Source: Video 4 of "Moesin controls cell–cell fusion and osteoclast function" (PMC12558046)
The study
Osteoclasts are multinucleated bone-resorbing cells formed when precursors fuse. The authors use human and mouse osteoclast cultures, and mice, to study how the actin cytoskeleton and its links to the plasma membrane, including the ERM protein moesin, bear on osteoclast formation and activity. They are also interested in tunneling nanotubes (TNTs), thin F-actin-containing bridges between cells.

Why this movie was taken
It is one of three similar live recordings (Videos 3-5) related to Fig. 1 E, part of the basic description of how these cells interact. It shows human osteoclasts differentiated from blood monocytes with M-CSF and RANKL; no knockdown or drug is mentioned. Single panel, transmitted-light DIC on a confocal microscope, grey scale, no fluorescent marker. One image every 5 min; the printed clock (hour:min) runs from 00:00 to 02:30. The file repeats frames (about 31 distinct). No scale bar is visible in the frames shown; the day of differentiation is not stated for this movie.

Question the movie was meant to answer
How do neighbouring cells contact each other over time, and do any of them fuse, and if so, through what kind of contact?

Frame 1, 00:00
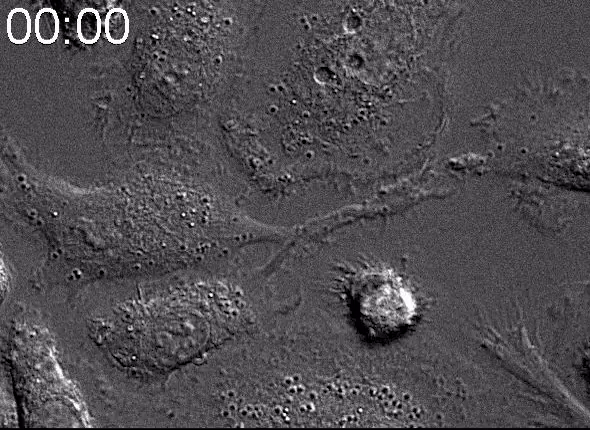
Human blood monocytes are becoming osteoclasts here: M-CSF keeps the precursors alive, and RANKL switches on the programme that makes them fusion-competent. From other work, precursors migrate, touch, adhere and merge their plasma membranes, pooling nuclei into a larger cell able to resorb bone. Actin drives the protrusions that make contact, and ERM proteins such as moesin tie that cortex to the membrane. The recording asks which contacts, broad edges or thin bridges such as TNTs, lead to fusion.

At the start, the culture mixes states. Most cells are well adhered and thinly spread, with granules and vacuoles crowded around their centres; nuclei are hard to count in DIC, so I can't say which are already multinucleated. One cell stands tall and compact, giving steep DIC relief, and bristles with short spikes, probably filopodia or retraction fibres; it may be a less spread precursor, or a cell rounding up.

A spread cell sends a tapering arm toward a distant neighbour, meeting or crossing other processes on the way. Its width and enclosed granules suggest a cytoplasmic extension rather than a very thin TNT, but DIC shows neither F-actin nor whether cytoplasm is continuous. Contact is therefore plausible here; fusion is not yet shown.

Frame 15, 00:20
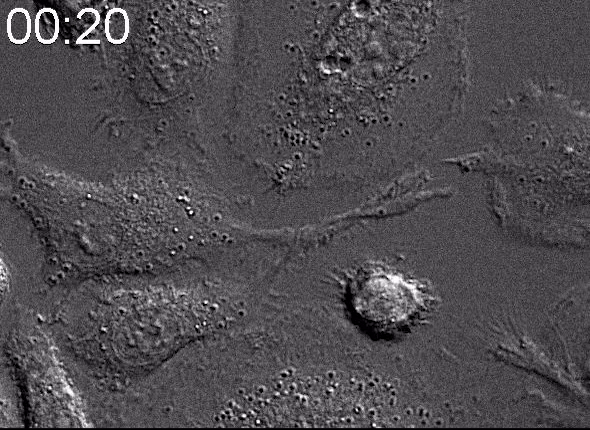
The cells are testing contacts and letting go, and none visibly merges in these 20 minutes. The long arm is already forked at 00:00, with one prong meeting the curved margin of the large cell above, close to the distant neighbour's pointed process. By 00:10 that link has gone, leaving two free prongs and a narrow gap before the neighbour. That favours touch or overlap over cytoplasmic continuity, although a bridge too thin for DIC could remain. The large cell itself is spreading: its edge facing the neighbour advances by about a third of a nuclear diameter, probably as a thin lamella, while its edge above the arm barely moves.

The neighbour is remodelling its edge: a ruffled lamella appears beside its body by 00:05, fades and re-forms, and the cell ends up flatter and broader. Such ruffles typically come from Arp2/3-driven branched actin. A lower cell, lying beneath the spread cell and its arm, ruffles strongly on one side at 00:10, then smooths and tapers.

The compact cell stays tall while its spikes rearrange and its outline broadens slightly. It shows no progress toward division or blebbing death, so a poorly spread precursor remains plausible.

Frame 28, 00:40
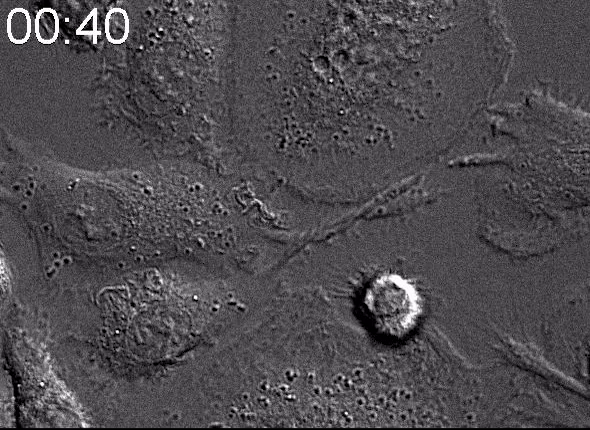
The large upper cell keeps spreading while the long arm is being re-tensioned; no fusion is visible. The upper cell's thin margin advances on two fronts, gaining about two-thirds of a nuclear diameter toward the right-hand neighbour and less toward the arm. It almost reaches the arm below and meets or overlaps the neighbour's spiky edge by 00:40. This broad lamellar contact probably reflects Arp2/3-driven spreading, but DIC cannot show whether membranes have joined.

The arm's fork remains separated from the neighbour's pointed process. Its curved root to the spread cell thins as a straight side strand becomes more prominent and lines up with the distal arm, suggesting that tension has shifted. My earlier assignment of the whole arm to the spread cell is therefore uncertain; two cells' processes may overlap. Fresh ruffles appear near the root and on the lower cell by 00:40.

The compact cell rounds up, with a narrower, smoother outline, rather than spreading as I suggested. Cortical contraction with loss of adhesion is likely; mitotic rounding remains possible, but no division is visible.

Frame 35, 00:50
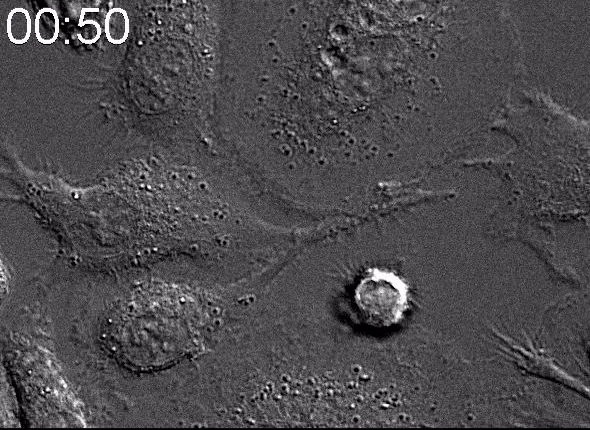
The cells keep reshaping their contacts, and I see no fusion. The upper cell's thin margin now runs up against the long arm, while the arm's fork lengthens toward the right-hand neighbour, two slender strands replacing its blunter end. This brings three cells' edges close together, but the fork tip still stops short of the neighbour's body, and DIC cannot tell abutting membranes from joined ones. The arm's curved and straight roots now meet in a clear Y, consistent with tension shared between two strands; overlap of two cells' processes remains possible.

Ruffles near the arm's root and on the lower cell have gone by 00:45, and that cell settles into a smooth oval, so these are brief bursts of actin assembly. The neighbour instead extends a thin edge below its body.

The compact cell bulges to one side at 00:45, then is round and smaller again by 00:50. That reversal makes mitotic rounding less likely and suggests competing protrusion and cortical contraction.

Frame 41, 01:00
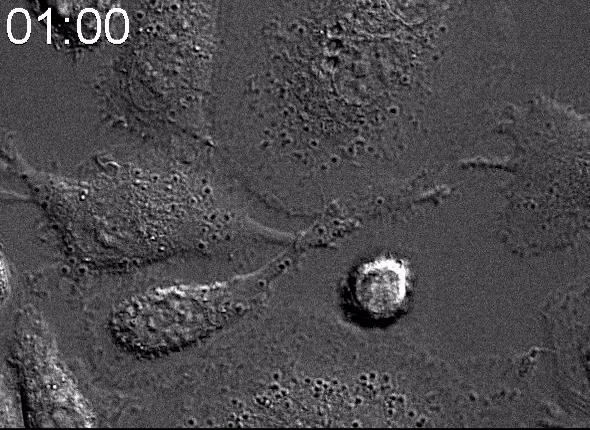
The lower cell is polarising along the arm, and its cytoplasm appears to be moving into the straight strand. Its oval body lengthens by 00:55 and becomes a teardrop by 01:00, with granules in the strand up to the Y and a cluster just beyond it. The lower cell may therefore contribute to the arm, or its strand may simply overlap a process of the spread cell. The spread cell's curved root sharpens into a ridge ending at the same junction, so this is now the closest candidate contact. Granules on both sides fit continuous cytoplasm, but also overlapping processes; neither bodies nor nuclei have merged.

The arm's fork collapses to one tip by 00:55, then its distal part thins, still short of the neighbour's process. The upper cell's margin lies along the same line, so its edge may form part of what remains there. At lower right, a spiky process largely disappears within five minutes, probably by rapid retraction.

The compact cell broadens with a ruffled edge at 00:55, then contracts and loses most visible spikes, repeating its protrusion–contraction cycle.

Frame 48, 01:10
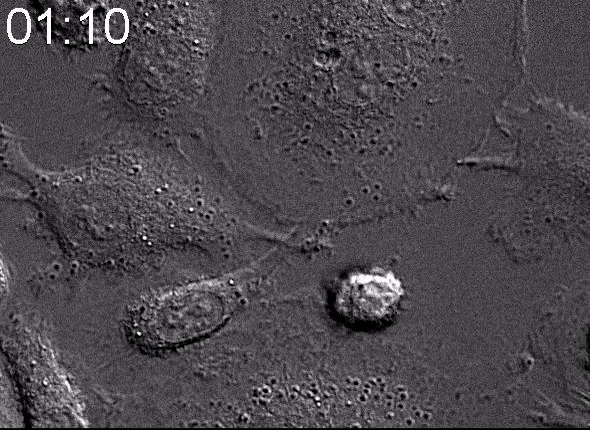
The lower cell is disengaging from the shared junction rather than fusing through it. Its front splits into several fine strands by 01:05. By 01:10 the granules have left those strands, the body is oval again, and one thin strand remains, probably because the cell withdrew cytoplasm while its tip stayed attached. That strand now seems to cross the spread cell's root, while the granule cluster lines up better with the root. This weakens my case for cytoplasm continuous with the lower cell and favours overlap. As the lower cell relaxes, a single large oval nucleus shows, consistent with an unfused precursor.

The compact cell flattens at 01:05, with a fine thread from the granule cluster reaching its edge, then contracts again. By 01:10 a faint line instead runs toward it from the lower cell. These could be TNT-like bridges, filopodia or retraction fibres.

The right-hand neighbour's upper margin is drawn to a point where it meets a thin line from above. That line is best read as the large upper cell's advancing edge, sharpened in DIC, rather than a separate process, so the two cells still share an adhesive contact, probably under tension. No cell bodies merge.

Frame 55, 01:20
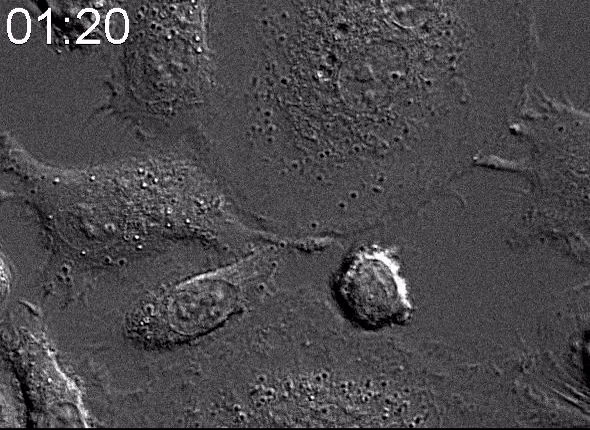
The spread cell is consolidating its arm into one smooth process, while the lower cell returns to the junction; I see no fusion. By 01:15 the granule cluster sits inside a tapered continuation of the curved root, supporting the spread cell as owner of at least this proximal arm. The bristly tip that faced the right-hand neighbour shrinks to a small tapered remnant by 01:15 and a faint curved edge by 01:20, so it was probably retracted or detached.

The lower cell replaces its thin strand with a broad, granule-bearing front whose margin reaches the root by 01:20. Its release at 01:10 was therefore temporary. Its oval nucleus edges toward the junction by about a quarter of its diameter in ten minutes, as if the whole cell were creeping forward, but a boundary between the cells remains visible.

The large upper cell now shows one clear oval nucleus and the edge of what looks like a second at the border of the field, so it may already be multinucleated.

The compact cell rounds, then broadens with a ruffled edge, narrowing its gap to the arm tip. The faint line toward it has vanished by 01:15, favouring a transient filopodium or retraction fibre over a lasting TNT.

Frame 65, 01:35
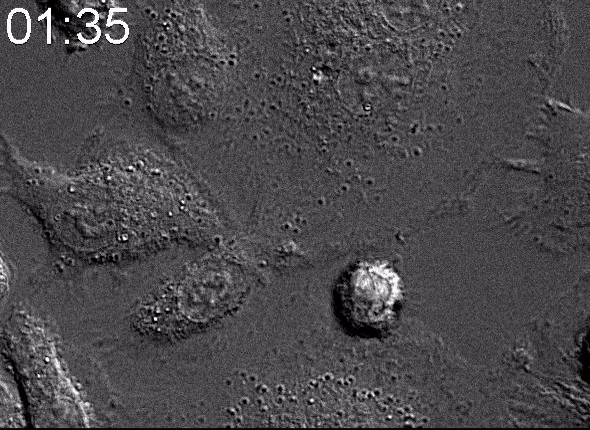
The upper-left cell is closing on the large upper cell, and their shared border is now a strong candidate for fusion. Until 01:25 a granule-free strip separated the two granular bodies along a long, straight edge. By 01:30 the upper-left cell loses its spikes and shifts toward the upper cell, its nucleus moving about half a diameter, and by 01:35 scattered granules lie in the strip. Membranes may have merged, but overlapping lamellae could also look like this.

The compact cell touches the arm and lets go. By 01:25 it pushes a blunt lobe up to the arm tip, and the arm is thin and straight, as if under tension; by 01:35 the lobe has withdrawn and the cell is round again.

The arm then broadens and loses its outline. By 01:35 the margins between the upper, spread and lower cells are hard to trace, though flattened lamellae or a slight focus shift could hide them. The lower cell's nucleus keeps creeping toward this junction.

The fine line from the arm to the right-hand neighbour is best read as the upper cell's free margin, which breaks up partly by 01:35. The neighbour retreats from this edge, leaving spikes that are probably retraction fibres. The spread cell puts out a lamella toward the upper-left cell.

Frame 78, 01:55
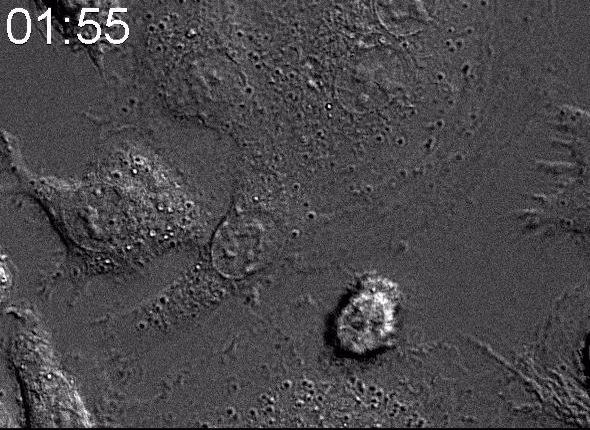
The lower cell is probably fusing with the large upper cell, and this is the strongest evidence of its fusion so far. Its oval nucleus had been creeping toward the junction; after 01:45 it moves about twice as fast or more, covering roughly half a nuclear diameter in ten minutes, while a granular tail stays behind. By 01:50 granule-bearing cytoplasm links the two, and by 01:55 one smooth, concave margin runs from the upper group down around the nucleus. Cytoplasmic continuity would let microtubule motors or actomyosin draw the nucleus in, though migration beneath an overlapping lamella remains possible.

The upper-left cell joins the same mass at about this time or slightly earlier: the strip between it and the upper cell fills with granules through 01:40–01:50, and I can trace no continuous boundary by 01:55. Both candidate fusions involve broad contacts at this stage, but a thin bridge could have started either.

The spread cell instead withdraws from the junction by 01:50, correcting my 01:35 suggestion that it might be merging there. The right-hand neighbour also draws back, leaving a comb of spikes facing the upper cell's margin, so that long contact has not led to visible fusion. The compact cell stays separate, rounding and then ruffling on one side.

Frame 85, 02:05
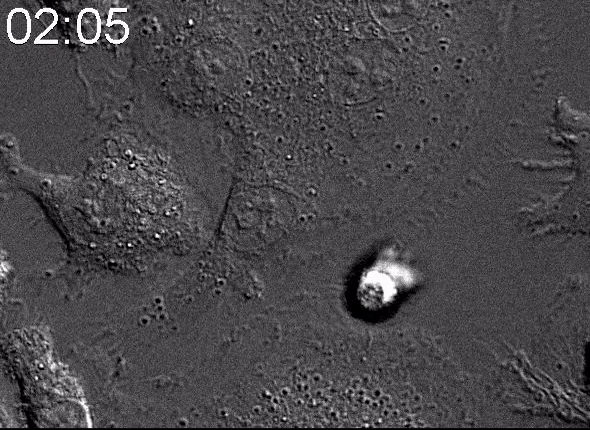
The lower cell's nucleus is being taken further into the upper mass, which strengthens the case for fusion. It moves inward quickly until 02:00 and then slows, and its crisp outline softens by 02:00, as if it were flattening into a thinly spread shared cytoplasm. The granular tail does not follow: it thins into a few clusters that stay where the cell's rear had been, so the rear may remain adherent or have been left behind. Including one cut by the border of the field, four nucleus-like ovals now lie in this mass with no continuous boundary I can trace, as in a multinucleated osteoclast, but DIC cannot prove continuity.

The spread cell still looks separate: the mass's edge beside the incoming nucleus, already present at 01:55, lengthens and straightens into a sharp line facing the spread cell's thin margin, so close apposition alone has not produced fusion here. From the upper left, another cell extends a thin, wavy sheet toward it by 02:05.

The compact cell rounds by 02:00, then shrinks its footprint and raises a blurred, out-of-focus lobe by 02:05. It is probably contracting and losing adhesion; detachment or early blebbing is possible.

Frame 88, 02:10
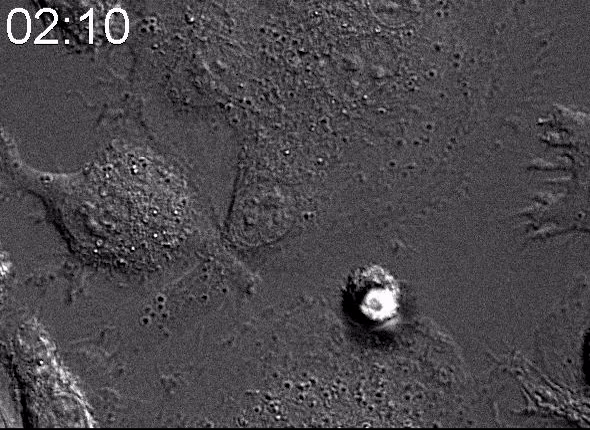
The merged mass is probably pulling its trailing edge tight around the incoming nucleus. The nucleus's outline sharpens again, and a concave margin now runs beneath it, tapering to a corner at the junction with the spread cell. No boundary appears between this nucleus and the upper mass, so fusion remains the best reading, but the crisp outline weakens my 02:05 idea of steady flattening.

The spread cell rounds its body yet sends a band past that corner, in line with the granule clusters I called the lower cell's tail. Some of those granules may therefore belong to the spread cell, or to cytoplasm left behind. The straight line persists, so these two cells still look apposed rather than joined.

The compact cell loses its blurred lobe and raises a rounded bulge on the opposite side, which fits cortical contraction with blebbing and argues against detachment; early death remains possible. Beside it, the vacuolated cell below shows a ruffled, curved edge, probably a lamella approaching or underlapping it.

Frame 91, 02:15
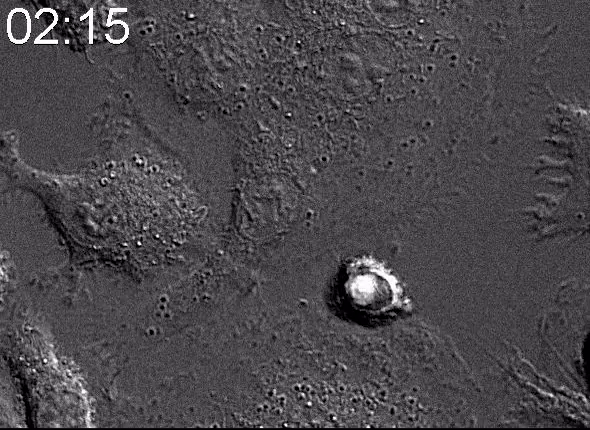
The compact cell is re-spreading after its contraction, so this looks like another turn of its protrusion–contraction cycle, and early death now seems less likely. Its footprint widens under a ruffled rim, probably new actin assembly, while a tall rounded centre remains. One side draws out into a point in line with the thin margin of the vacuolated cell below. These edges may touch or overlap, but both bodies stay distinct.

The merged mass keeps the lower cell's nucleus, with granular cytoplasm continuing up to the other nucleus-like ovals and no dividing boundary, so fusion still fits best. The straight edge beside that nucleus stays as strong as before and turns more upright, which fits a taut free margin. Only the tapering margin beneath the nucleus fades, while wrinkles appear over it, so tension may be redistributing locally, although a slight focus change could add to this.

The spread cell's band past the junction fades, probably by retraction or flattening, while its body puts out a small ruffle toward the mass. I see no fusion between them; the scattered granules that stay behind still have no clear owner.

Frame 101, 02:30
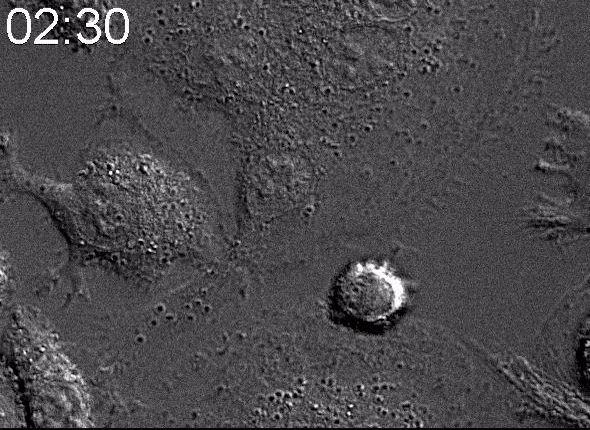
The merged mass holds its shared outline to the end, so fusion of the lower cell with the upper cell remains the best reading. The lower cell's nucleus keeps moving slowly inward along a broad, granule-filled neck, by about a third of its diameter since 02:15, with no dividing boundary that I can trace. It is drawing nearer to the other nuclei, as expected in a shared cytoplasm. The wrinkles over it smooth out by 02:20, probably as local tension or membrane folding eases. The granule clusters at the lower cell's former rear stay put and outside the mass.

The spread cell stays separate. Its thin margin reaches the mass's lower corner by 02:25, while a small forked process there, present at 02:20–02:25, fades by 02:30, like other short-lived probes.

The compact cell loses its tall centre and pointed side by 02:20, briefly points toward the junction, then becomes a low, round dome with a few spikes. It has neither divided nor fused, and its continuing reshaping argues against early death.

Over the recording, many contacts failed; the probable fusions involved broad contact, though a thin initiating bridge, hidden from DIC or lost between frames, cannot be excluded.

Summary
Human monocyte-derived osteoclast precursors, primed by RANKL, probe their neighbours with ruffles, lamellae and thin processes. These are presumably actin-driven, and most contacts let go. The large upper cell spreads a thin lamella throughout the first 90 minutes, meeting the right-hand neighbour by 00:40; the neighbour later retreats without visible fusion. From 00:00 to 01:20 a long arm, with strands from the spread and lower cells converging on it, forks, thins and retracts. The lower cell leaves the shared junction by 01:10, then returns with a broad front by 01:20. From 01:30 to 01:55 the granule-free strip between the upper-left and upper cells fills with granules, and their long border is lost. The lower cell's nucleus, creeping forward since 01:10, speeds up after 01:45, and by 01:55 one margin encloses it with the upper group. By 02:30 three nucleus-like ovals lie in granular cytoplasm with no continuous boundary I can trace; a fourth, cut by the edge of the field, was clear until 02:05. A multinucleated cell has therefore probably grown from a partner that may already have had two nuclei. The spread cell stays separate. The compact cell repeatedly ruffles and contracts, touches the arm at 01:25, and neither fuses nor divides.

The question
The movie answers this partly. It shows clearly that contacts are mostly transient: the arm's fork by 00:55, the lower cell's strand at 01:10, the compact cell's touch at 01:25 and the neighbour's long contact with the upper cell all fail or change. Two fusions are probable at nearly the same time: the upper-left cell with the upper cell, across a long side-by-side border (01:30–01:55), and the lower cell with the upper cell (01:35–02:05). Both had broad, overlapping margins when boundaries disappeared, although thin processes had reached the lower cell's junction earlier. In other time-lapse work on human osteoclasts, broad contacts and phagocytic cups each accounted for over 40% of fusions and tubes for about 7% [PMC6221100]. DIC cannot show F-actin, membrane opening or cytoplasmic mixing, and five-minute sampling could miss a short-lived TNT.

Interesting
1. The spread cell faces the merged mass from 02:00 to 02:30, touching at least near its lower corner, without visibly joining it, while two other neighbours apparently do. Contact alone may not be enough. Partners need not be equally competent: cells lacking DC-STAMP or OC-STAMP can still fuse with normal ones, suggesting complementary founder and follower roles [PMC8429379]. Confidence is moderate; image membrane dyes and fusion markers, then track which touching pairs mix cytoplasm.

2. The lower cell's nucleus creeps forward from 01:10 to 01:45, then moves about two to three times faster until 02:00, while granule clusters at the cell's former rear stay put to the end. The slow phase looks like whole-cell migration; the fast phase might reflect cytoplasmic joining, with motors or actomyosin pulling nuclei together. The change of speed is clear, but its cause is a guess and the granules' owner is uncertain. Label nuclei, microtubules and each cell's cytoplasm, then inhibit dynein or myosin II after mixing begins.

3. The compact cell repeatedly ruffles, rounds and re-spreads, with a blurred lobe at 02:05. It may have weak adhesion or high cortical tension. In other work, weakening the ERM-mediated link between cortex and membrane promotes osteoclast fusion [PMC12312182], so a stiff, tightly linked cortex could limit it here. The cycling is clear; the link to fusion is speculative, from one cell. Image F-actin and phospho-ERM with a viability dye, and measure membrane tension.

